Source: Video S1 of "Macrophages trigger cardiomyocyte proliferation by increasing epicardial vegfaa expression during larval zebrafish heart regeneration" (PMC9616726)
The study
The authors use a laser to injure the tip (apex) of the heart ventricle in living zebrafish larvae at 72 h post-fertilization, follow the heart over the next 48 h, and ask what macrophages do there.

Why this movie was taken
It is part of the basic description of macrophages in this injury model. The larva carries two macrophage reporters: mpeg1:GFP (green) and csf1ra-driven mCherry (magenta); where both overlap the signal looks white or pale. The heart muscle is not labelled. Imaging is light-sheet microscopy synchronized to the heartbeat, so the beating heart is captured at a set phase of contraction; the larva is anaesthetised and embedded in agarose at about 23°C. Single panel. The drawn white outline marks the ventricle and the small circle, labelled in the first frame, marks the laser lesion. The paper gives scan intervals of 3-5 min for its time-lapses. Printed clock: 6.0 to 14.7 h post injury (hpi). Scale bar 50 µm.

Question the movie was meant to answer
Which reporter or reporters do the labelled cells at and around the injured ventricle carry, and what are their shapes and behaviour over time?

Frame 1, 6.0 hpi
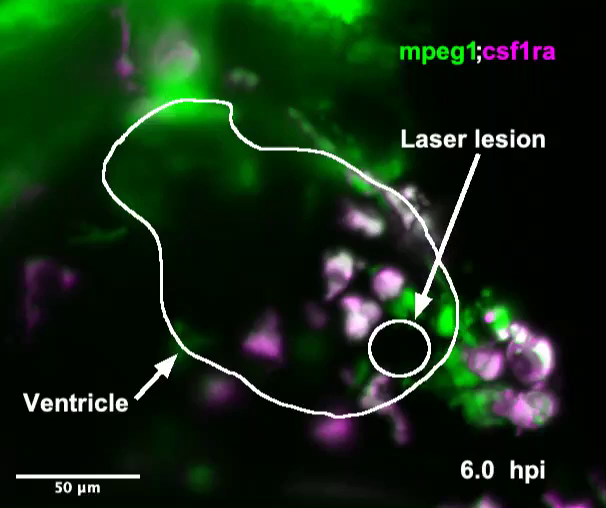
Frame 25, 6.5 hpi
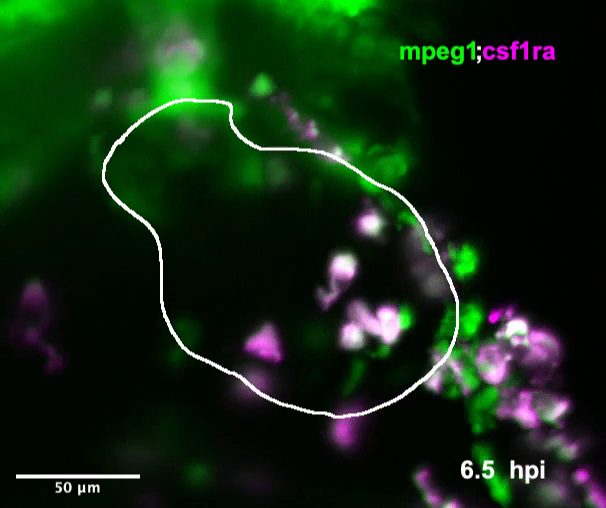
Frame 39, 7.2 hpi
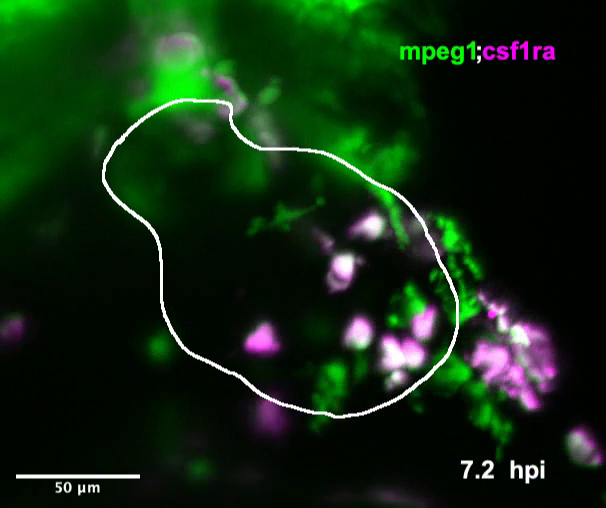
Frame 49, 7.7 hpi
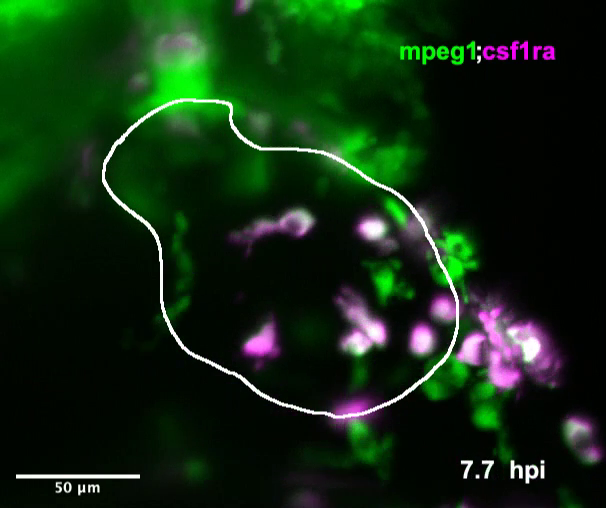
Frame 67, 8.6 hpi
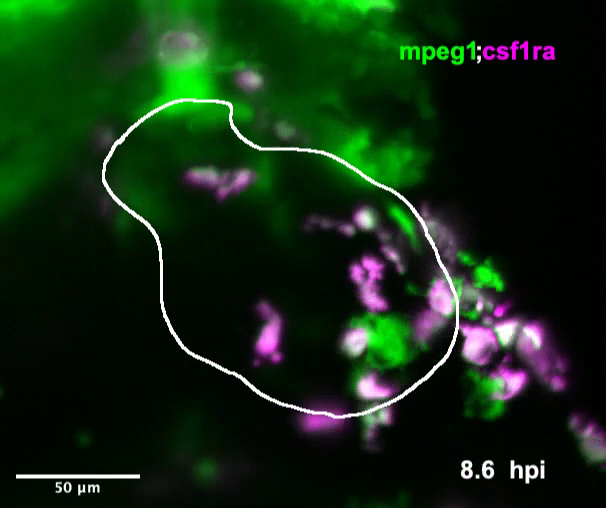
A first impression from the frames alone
A tiny csf1ra-only spot stays at almost the same place all movie while macrophages stream past it. Seen: an intense, sharp csf1ra spot roughly 3-5 µm across, with no evident mpeg1, is recognisable in nearly every sheet. It touches an mpeg1-dominant cell at 6.0-6.1 hpi, is bare by 6.3-6.9, and then lies beside a changing set of cells. Its net displacement by eye is only about 10 µm in 8.7 h. The notes never mention it, and it is an exception to 'almost none lack mpeg1'. It is too small and too static for a crawling macrophage. Inference: it could be a macrophage fragment or corpse that resists clearance, an acidic compartment where GFP is quenched and mCherry survives, a pigment-cell part expressing csf1ra, or an autofluorescent grain. If it is a corpse, hours of contact without removal would be notable, and it could serve as an anchor for the cluster.

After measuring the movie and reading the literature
A fixed red speck sits beside moving macrophages
In one injured fish larva, a tiny bright red speck with no detectable green keeps nearly the same place beside the heart for almost nine hours while macrophages come and go; what it is cannot be told from the movie, and a bit of pigment-cell or other immobile red-fluorescent material is the simplest guess.

The identity of this spot cannot be tested here: there is no non-transgenic image, brightfield, z-slice or dye, and no other movie with the csf1ra reporter. What follows concerns one spot in one larva.

The observation holds. A single tiny csf1ra maximum outside the ventricular apex can be followed in 189 of 189 frames, about 174 of them real time points. Crops look like one object 2-4 µm across. In the 35 frames where it stands clear, its green is below that of its surroundings while red is near saturation. In the rest, neighbours overlap it and the colour is less certain. It is the purest persistent red object, not the only one: at the strictest threshold nothing but the printed legend competes, but looser thresholds give from 21 to 1,088 other blobs.

It moves 10.2 µm in the frame. Three registrations of the tissue near the outflow tract put most of this down to the specimen sliding, leaving about 3.4-4.7 µm. A fourth reference, a stationary green spot at the lower left, moved about 20 µm and would leave about 11 µm. So the spot is nearly static and probably tissue-locked, but drift is uneven and the exact residual is unknown.

The plainest explanation is immobile pigment-cell or autofluorescent material. The supplement lists xanthophores as expressing this driver, and the group's earlier paper recognises magenta pigment autofluorescence by its immobility, though in eye and trunk. Against this, larvae were PTU-treated and no xanthophore shape is visible. A macrophage fragment is the main rival. A green cell beside it withdraws at 6.3 hpi and leaves it bare, and dye-stained dead bodies linger among macrophages in Video S4 for 0.9 h. But no death is seen, GFP loss needs an extra step, and the earlier paper reported only reverse migration in 12 injured-heart time-lapses. A quenched compartment in a living cell is unlikely given the 35 bare frames, but is not excluded.

The anchor idea failed the available test: bright-cell occupancy is 0.39 round the spot and up to 0.68 further along the chain. Nearness to cells in 98% of frames means little, because arbitrary nearby points score 71-100%. True contact is untested in what is probably a projection.

The spot is not mentioned in the parts of the paper examined, which include Figure 1 and Figures S1-S3. mpeg1-csf1ra+ macrophages are called exceedingly rare, and this speck should not be counted as one. Its value is as a caution for colour-based counts with this driver.

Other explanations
(1) mCherry-containing corpse or fragment of a macrophage (about 30%). For: small, round, repeatedly adjoined; a green cell beside it at 6.0-6.3 h withdraws by frame 21 and leaves it bare; PI+ bodies linger near macrophages in S4. Against: no parent cell or death is seen; a fragment of a double-positive cell should keep GFP unless digested or from a GFP-negative cell; the group saw only reverse migration after heart injury, n = 12 time-lapses, but immune-cell death after tail resection, n = 6.
(2) Acidic compartment in a living macrophage, GFP quenched and mCherry surviving (about 10%). For: red/green reporters behave so (abstracts only). Against: no host cell is visible in 35 isolated frames; the other 138 frames cannot exclude it, and a host with too little GFP or mCherry to see is possible.
(3) Living csf1ra+mpeg1- cell (about 6%). Against: size and lack of migration.
(4) Laser-made or foreign autofluorescent debris (about 8%). Not excluded; it lies outside the drawn lesion.
(5) Hot pixel, compression artefact or several spots in turn (about 1%). Against: smooth multi-pixel profile and shared drift. Ringing in green is present at the spot but weak.
Anchor for the cluster: the test came out against it. Bright-cell occupancy round the spot is 0.39; 18-72 px further along the chain it is 0.59, 0.68, 0.57, 0.37, and on the other side 0.35-0.39. Some bright signal is nearby in 98% of frames, but also in 71-100% at the other points, so nearness is not specific.

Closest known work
Nearest opened: PMC7604347 (same group, passages): magenta autofluorescent pigment distinguished from immune cells by immobility. Differs: Kaede lines, eye and trunk. Left as new: only that one such immobile red speck lies beside the heart in Video S1.
PMC9616726 (source, passages opened): same larva and reporters; csf1ra+mpeg1- class and xanthophore labelling given, spot not.
PMC4764569 and PMC7479939 (search abstracts only): xanthophore-lineage projections with vesicles, guided by macrophages; this spot is not carried away.
PMC3931630 (search abstract only): acid quenching and mCherry release in lysosomes, cell culture.

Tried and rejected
Successive spots: rejected on crops plus step size. Real displacement of 10 µm: mostly drift by three references, not by the lower-left landmark. Faint GFP: not above the ring in isolated frames. 'Only csf1ra-only object in the field': rejected as absolute, since it holds only at the strictest threshold. Anchor: not supported (one offset test, one larva). Brightness trend: untestable, red clipped. Tail as biological shape: undecided, could be optical. Same spot in S2-S5: none by eye. A first drift script failed and was rerun.

